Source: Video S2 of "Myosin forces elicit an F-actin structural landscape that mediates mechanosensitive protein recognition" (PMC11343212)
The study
The authors rebuild myosin activity from purified proteins on holey carbon cryo-EM grids, to ask whether forces from myosin motors affect the structure of actin filaments (F-actin) and the binding of other proteins to them.

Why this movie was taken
It is a light-microscopy test of the assay with one motor type at a time, before freezing grids for cryo-EM. There are no cells. Left panel: myosin-6 (human, a minus/pointed-end directed motor). Right panel: myosin-5 (mouse, a plus/barbed-end directed motor). Motors are attached to the grid through an anti-GFP antibody; the filaments are not anchored by biotinylated seeds. The imaging buffer contains ATP. Blue: chicken skeletal muscle actin filaments containing 10% rhodamine-actin, by epifluorescence at room temperature. Grey: the holey carbon film in brightfield, from a single image, not a time series; the regular round spots are its holes (nominally 1.2 µm wide, 1.3 µm apart). The printed clock runs from 0 to 80 s, about 2 s per frame. Scale bar length not stated.

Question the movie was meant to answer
How do actin filaments behave over time on the grid surface with each motor alone?

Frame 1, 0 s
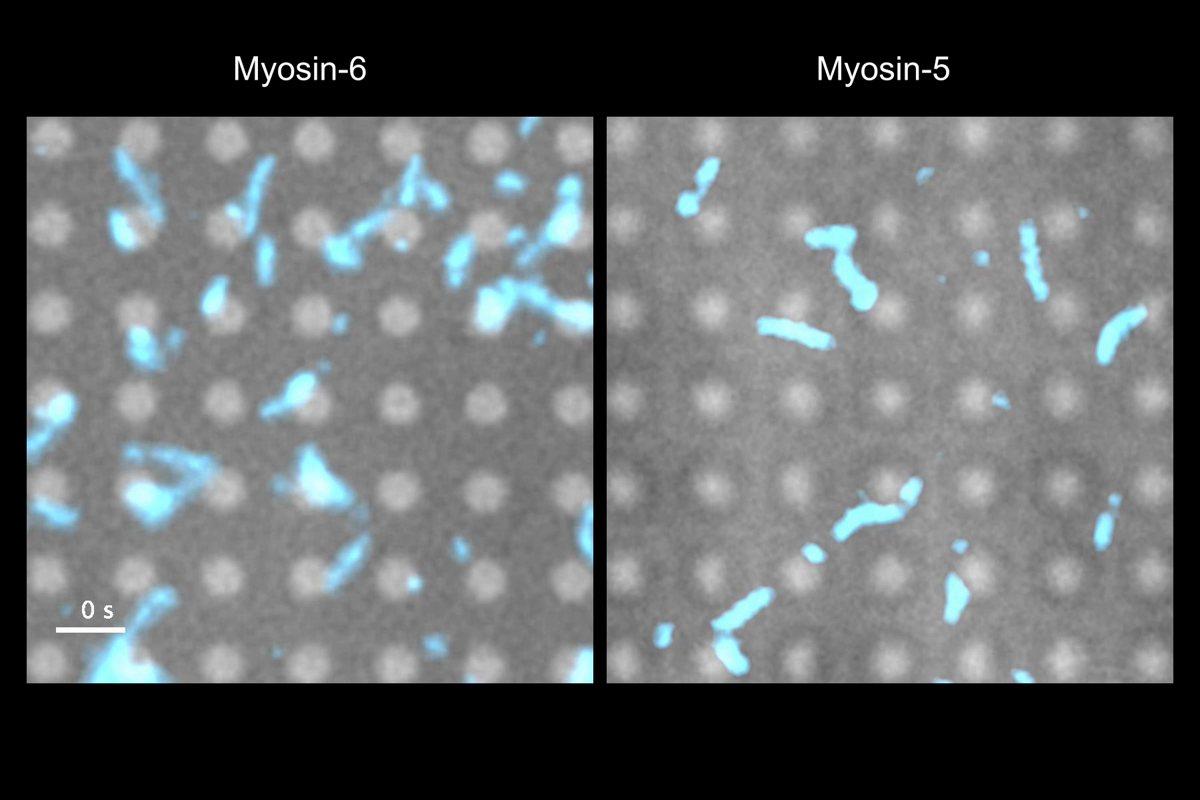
Each grid is a reconstituted gliding assay: antibody-held motors fix their tails to the carbon, while their heads bind actin, hydrolyse ATP and step along it. Because the motors cannot travel, their strokes should push the filament instead. Myosin-6 walks toward the pointed end, so its filaments should glide barbed end first; myosin-5 should drive them pointed end first. Uniform rhodamine labelling hides that polarity, so direction of travel alone cannot reveal it. With no biotinylated seeds to hold the actin, nothing deliberate resists the motors, and the movie tests whether each motor is active on this support. Filaments spanning a hole, where there is no carbon to carry motors, are the ones cryo-EM could later image.

At time zero, actin is already on both grids, probably held by motors, although a still cannot separate motor binding from nonspecific sticking or show movement. On myosin-5, filaments are mostly separate, straight or gently bent, and up to roughly 2–3 µm long judging by the nominal 2.5 µm hole spacing. On myosin-6, actin is more crowded, with crossing filaments and bright patches that probably contain several overlapping or bundled filaments. Some actin on both grids extends over hole edges. The density difference may reflect loading rather than motor type.

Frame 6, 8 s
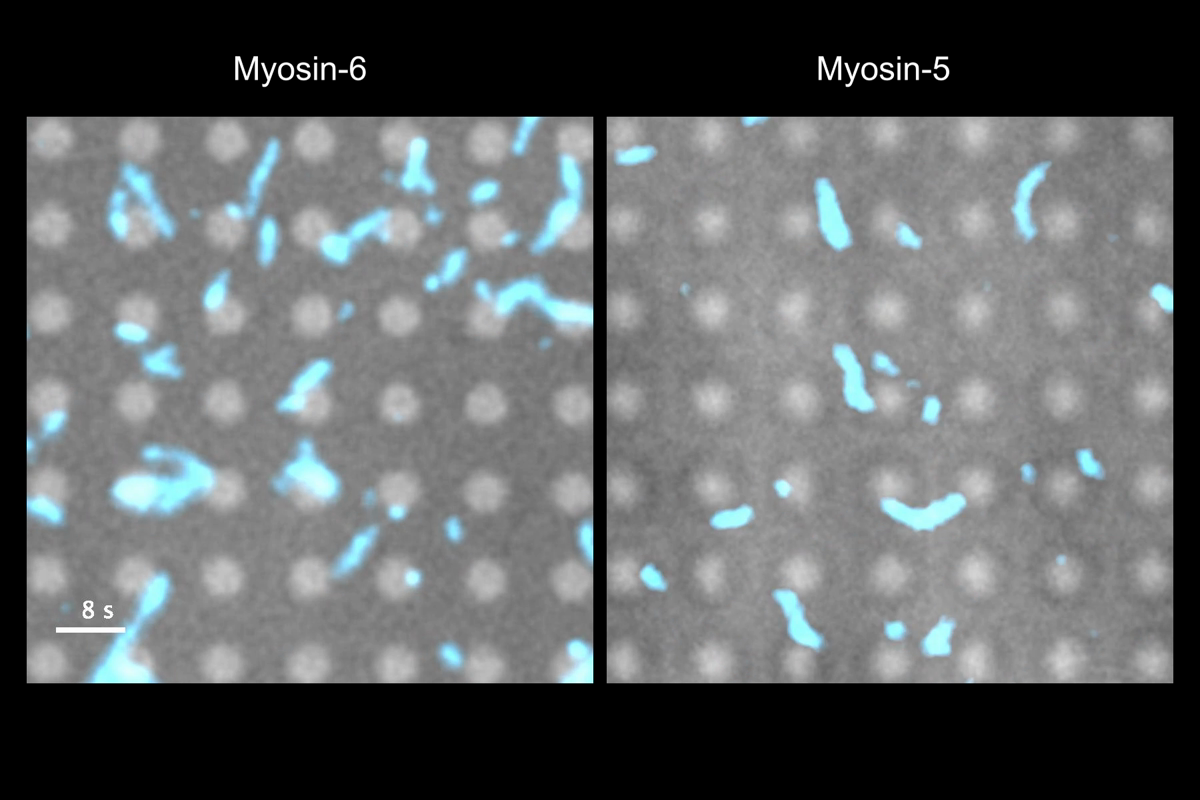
Both motors are cycling ATP and moving actin, which rules out simple sticking for most filaments, but myosin-5 works several times faster. On myosin-5, filaments mostly glide along their own length in different directions, so strokes rather than flow or drift carry them, covering about 1.5–2.2 µm in 8 s (0.2–0.27 µm/s). Their paths curve: one filament turns from lying almost across the field to pointing steeply along it, probably because fixed motors capture a fluctuating front end and the body follows. Overlapping short pieces part from longer filaments. Hold is not perfect: a filament at lower left swings round at 4 s and is gone by 6 s, while a bright piece appears above it and by 8 s lies about 2.5 µm away. Gliding is too slow for that, so detachment and recapture are probable.

On myosin-6, several filaments creep about 0.4–0.6 µm (0.05–0.07 µm/s), while others barely shift. One bright patch separates into two, supporting the earlier idea of overlapping filaments. In other work, scaffolds with two myosin VI also walked more slowly than those with two myosin V (130 against 273 nm/s; PMC4377546), though crowding or motor density could contribute here.

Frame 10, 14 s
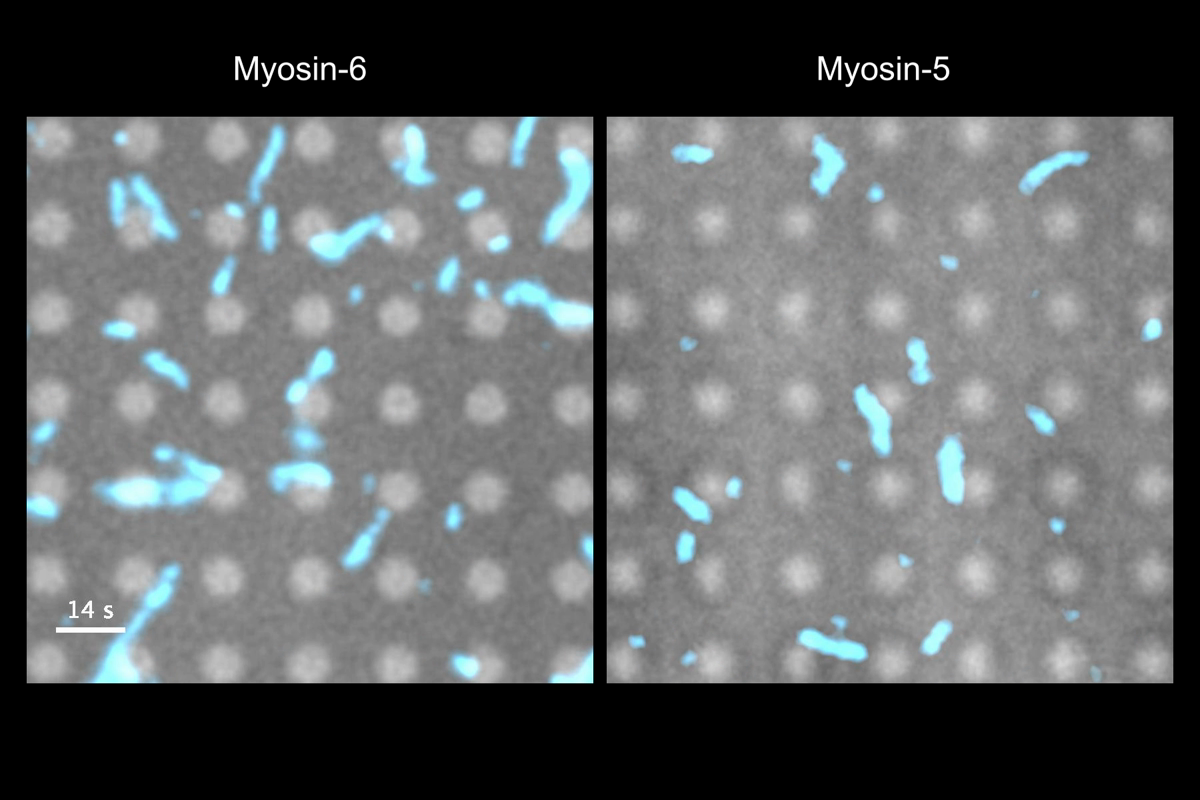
Myosin-5 keeps driving most filaments at about 0.25 µm/s, with no sign of ATP running short. The long curved filament shows the steering: its front end turns toward the next row of holes, the body threads after it, and by 14 s it lies straight and steep. Probably each fresh stretch of the tip is caught by new motors, fixing the path. One filament near the bottom, about 1 µm long, has stopped on the carbon and shifts less than 0.15 µm over these 6 s, so stuck or inactive motors may be holding it.

Near the middle, two short filaments meet, overlap and stay in contact. Higher up, two small pieces that had glided toward each other and met at 8 s pass and leave in opposite directions, ending almost 3 µm apart. Since they arrived separately, this is a crossing of oppositely directed filaments, not breakage.

On myosin-6, filaments still creep at roughly 0.05–0.07 µm/s, yet crowded clusters loosen: a T-shaped patch separates into a bar and a spot, and a bundle lengthens, as overlapping filaments probably slide past one another. One small piece vanishes between 12 and 14 s, probably by detaching.

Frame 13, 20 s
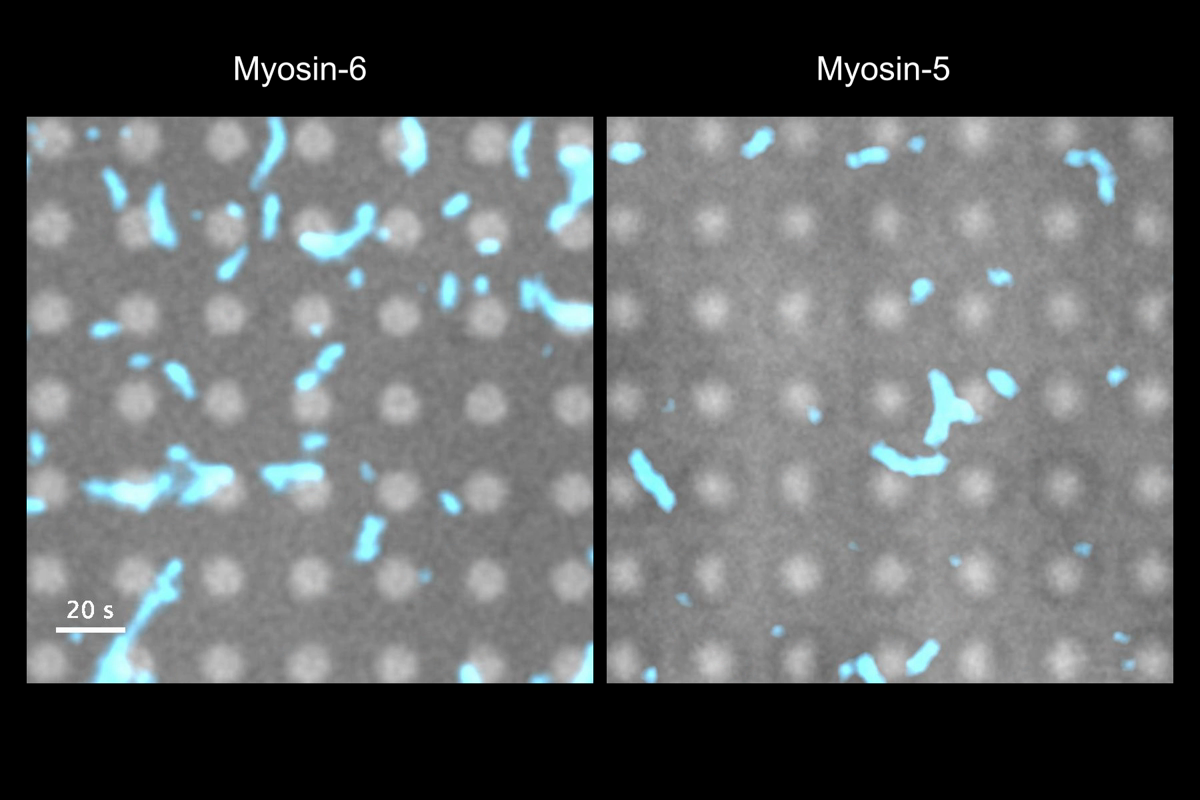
Myosin-5 keeps driving filaments at about 0.25–0.3 µm/s, and two long ones now pass each other near the middle. One runs down, then swings its front end sharply sideways beneath the second, bending into a hook that begins to straighten as its rear follows; the second slides the opposite way. Since these motors move actin in one polarity only, the pair are probably antiparallel. A short filament meets the second and forms a Y. With no branching protein listed, this is probably a crossing, not a branch. The filament stalled near the bottom moves off by 20 s, so its hold was reversible.

The two short filaments I described as staying in contact have parted, so that contact was transient. Toward the lower left, two other pieces line up and travel as one longer body; overlap or close following is as likely as end-to-end joining.

Myosin-6 remains slow, about 0.05–0.1 µm/s; one filament leaves a short piece behind it, again probably overlap resolving. One change is too abrupt for gliding: an arm of the top cluster blurs at 18 s and is gone by 20 s, when a new body lies against a filament almost 2 µm away. Probably it detached, swung or diffused, and was recaptured.

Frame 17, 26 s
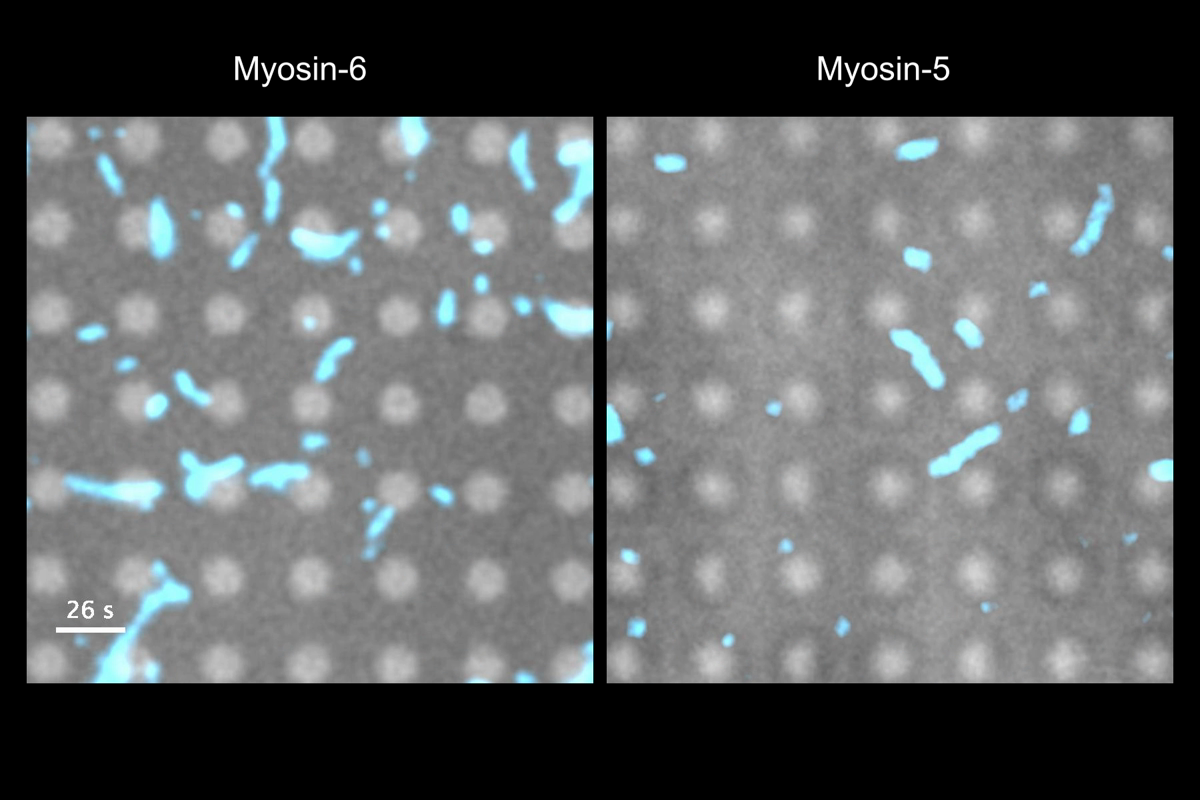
Myosin-5 keeps propelling filaments at about 0.25–0.3 µm/s, and this steady sliding separates their overlaps. The Y comes apart by 22 s: its short filament travels away across the edge of a hole while the long one slides off intact in the opposite direction, confirming a crossing rather than a branch. Crossing the edge without stalling suggests motors on the surrounding carbon still hold the filament. The long filament below curves its front end upward and then straightens. Another, hooked at 20 s, threads around its bend, as expected if the body follows the path set by its captured tip. The two lower-left pieces that travelled as one now part, so close following or overlap is likelier than end-to-end joining.

Myosin-6 continues at up to roughly 0.1 µm/s, enough to split its large horizontal cluster: one filament creeps outward and a gap opens behind it. A short filament also appears over a hole by 24 s, in the same step as another vanishes near the edge of the field. Either could be an exchange with solution; a transfer between them is also possible.

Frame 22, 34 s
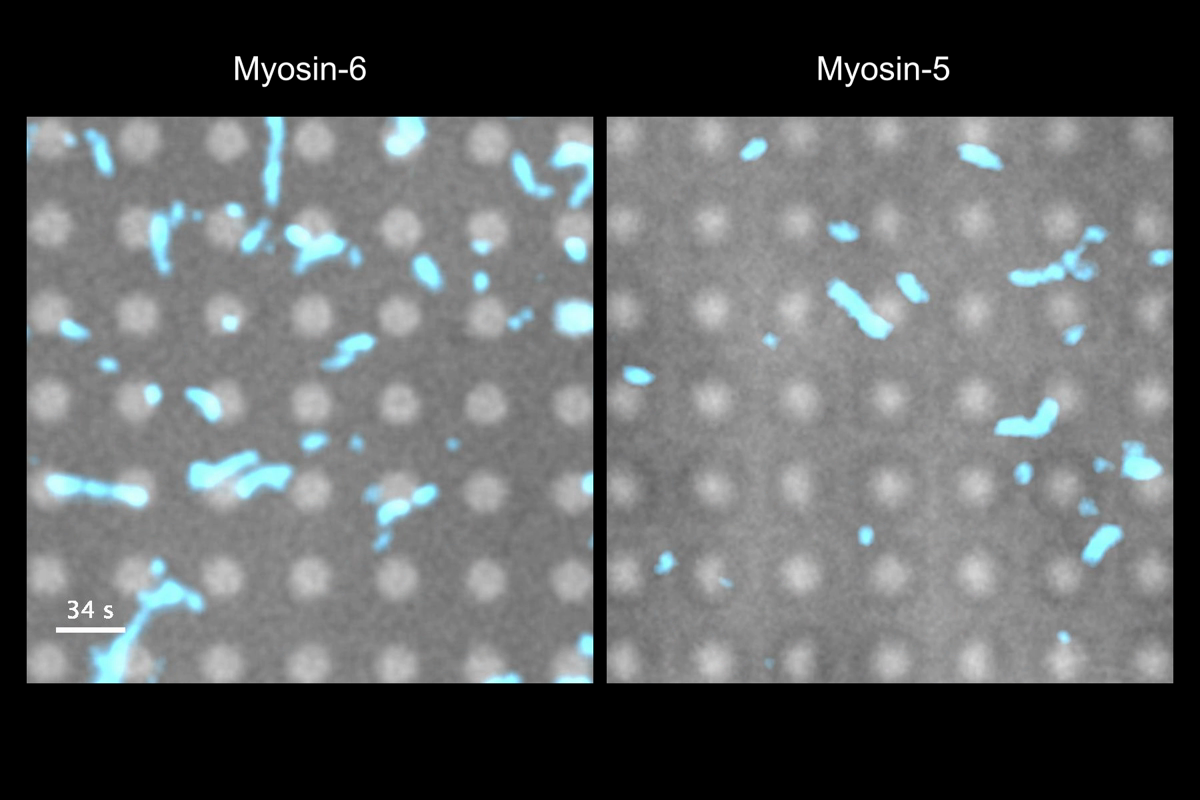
Myosin-5 keeps its pace, about 0.25–0.3 µm/s, so ATP is still not visibly limiting. The long filament near the middle is steered again: its front end turns upward by 32 s and the body straightens behind it. A short neighbour glides alongside in the same direction, so the two probably share polarity. Another long filament kinks its leading end upward at a hole edge. Towards the upper right, a filament meets a short one, briefly forms a Y, and turns left. Its rear now looks segmented; separate pieces travelling in line or breakage are both possible. A bright body entering from the right splits in two by 30 s, probably overlapping filaments.

Myosin-6 mostly creeps at 0.05–0.08 µm/s. Sliding now also builds overlaps: two neighbours in the large cluster close their gap. Other actin moves by exchange rather than gliding. Between 26 and 28 s one short filament vanishes, another appears, and a third, which had been creeping steadily one way, is set back about 0.7 µm and reoriented before creeping on in its new direction. A further piece is present only at 30 s. Brief capture and release fit all of these, since the actin is unanchored.

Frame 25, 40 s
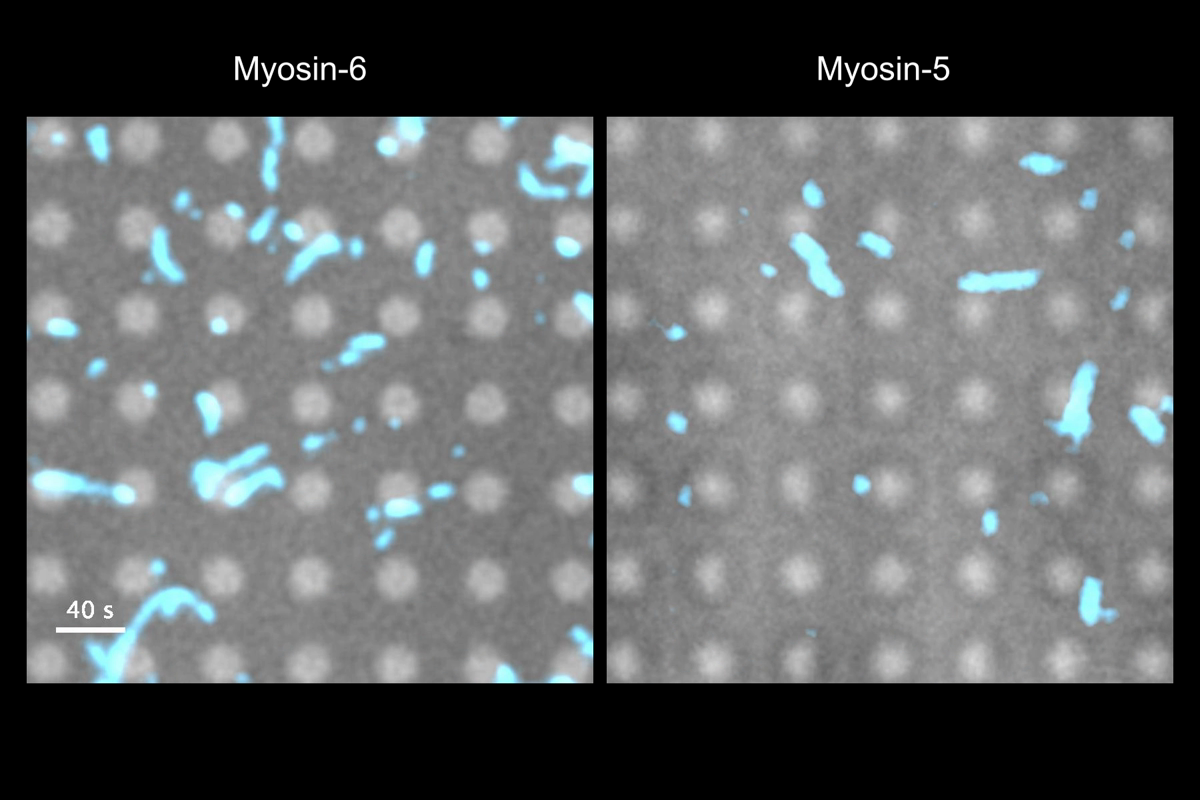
Myosin-5 keeps transporting filaments at about 0.2–0.3 µm/s. Two long-standing neighbours and a shorter filament ahead of them all glide up and left, so motors can drive nearby filaments in parallel without a cross-linker. The filament with the segmented rear slides left as one straight body of about 2.3 µm, while two pieces separate from its rear and one heads the opposite way. Since it has not shortened, overlap is now likelier than breakage. The kinked filament at the hole edge threads around its bend and straightens steeply. By 38–40 s its rear looks forked where a short filament gliding left has met it, probably another crossing.

Myosin-6 still creeps at roughly 0.04–0.07 µm/s where it moves at all, reshaping actin gradually; several short pieces keep their places. The long lower-left filament's T-like bend becomes a smooth arch as its far end advances, probably by local capture as with myosin-5. Two clusters shed short pieces, and the large one opens a fork, consistent with continued sliding of overlapping filaments.

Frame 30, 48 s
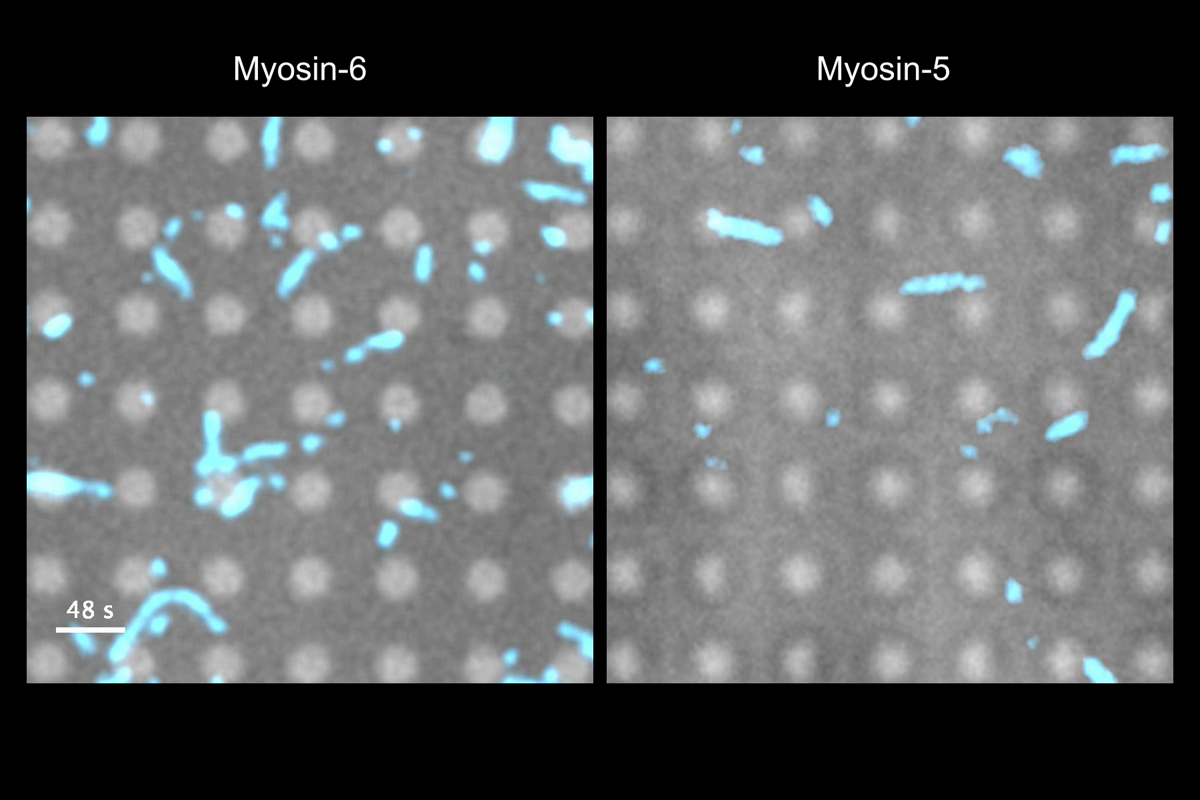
Myosin-5 keeps propelling actin at about 0.2–0.3 µm/s, so ATP is still not visibly limiting. The upper-left long filament turns its front end leftward by 42 s and straightens behind it, and a short follower nearly catches its rear before taking a different course. The forked rear at right resolves by 44 s as its short partner glides away, confirming a crossing. Another filament arcs close beneath that rear and continues left, so brief contact neither captures nor stops it.

Myosin-6 moves its longer filaments at roughly 0.05–0.07 µm/s, while most short pieces that can be followed hardly move, so activity on this grid is uneven. One filament slides into the large cluster while an arm of the cluster separates, and the arch sheds a short piece. At upper right, a hooked filament creeps forward and its bent rear is drawn straight over several seconds, so it too threads through its own bend. Another change is too abrupt for gliding: a bright cluster at the top blurs at 44 s, and a similar body sits over 2 µm away by 46 s, probably after detaching, diffusing and being recaptured, although a separate arrival is possible. Without anchors, the motors alone may not always hold actin down.

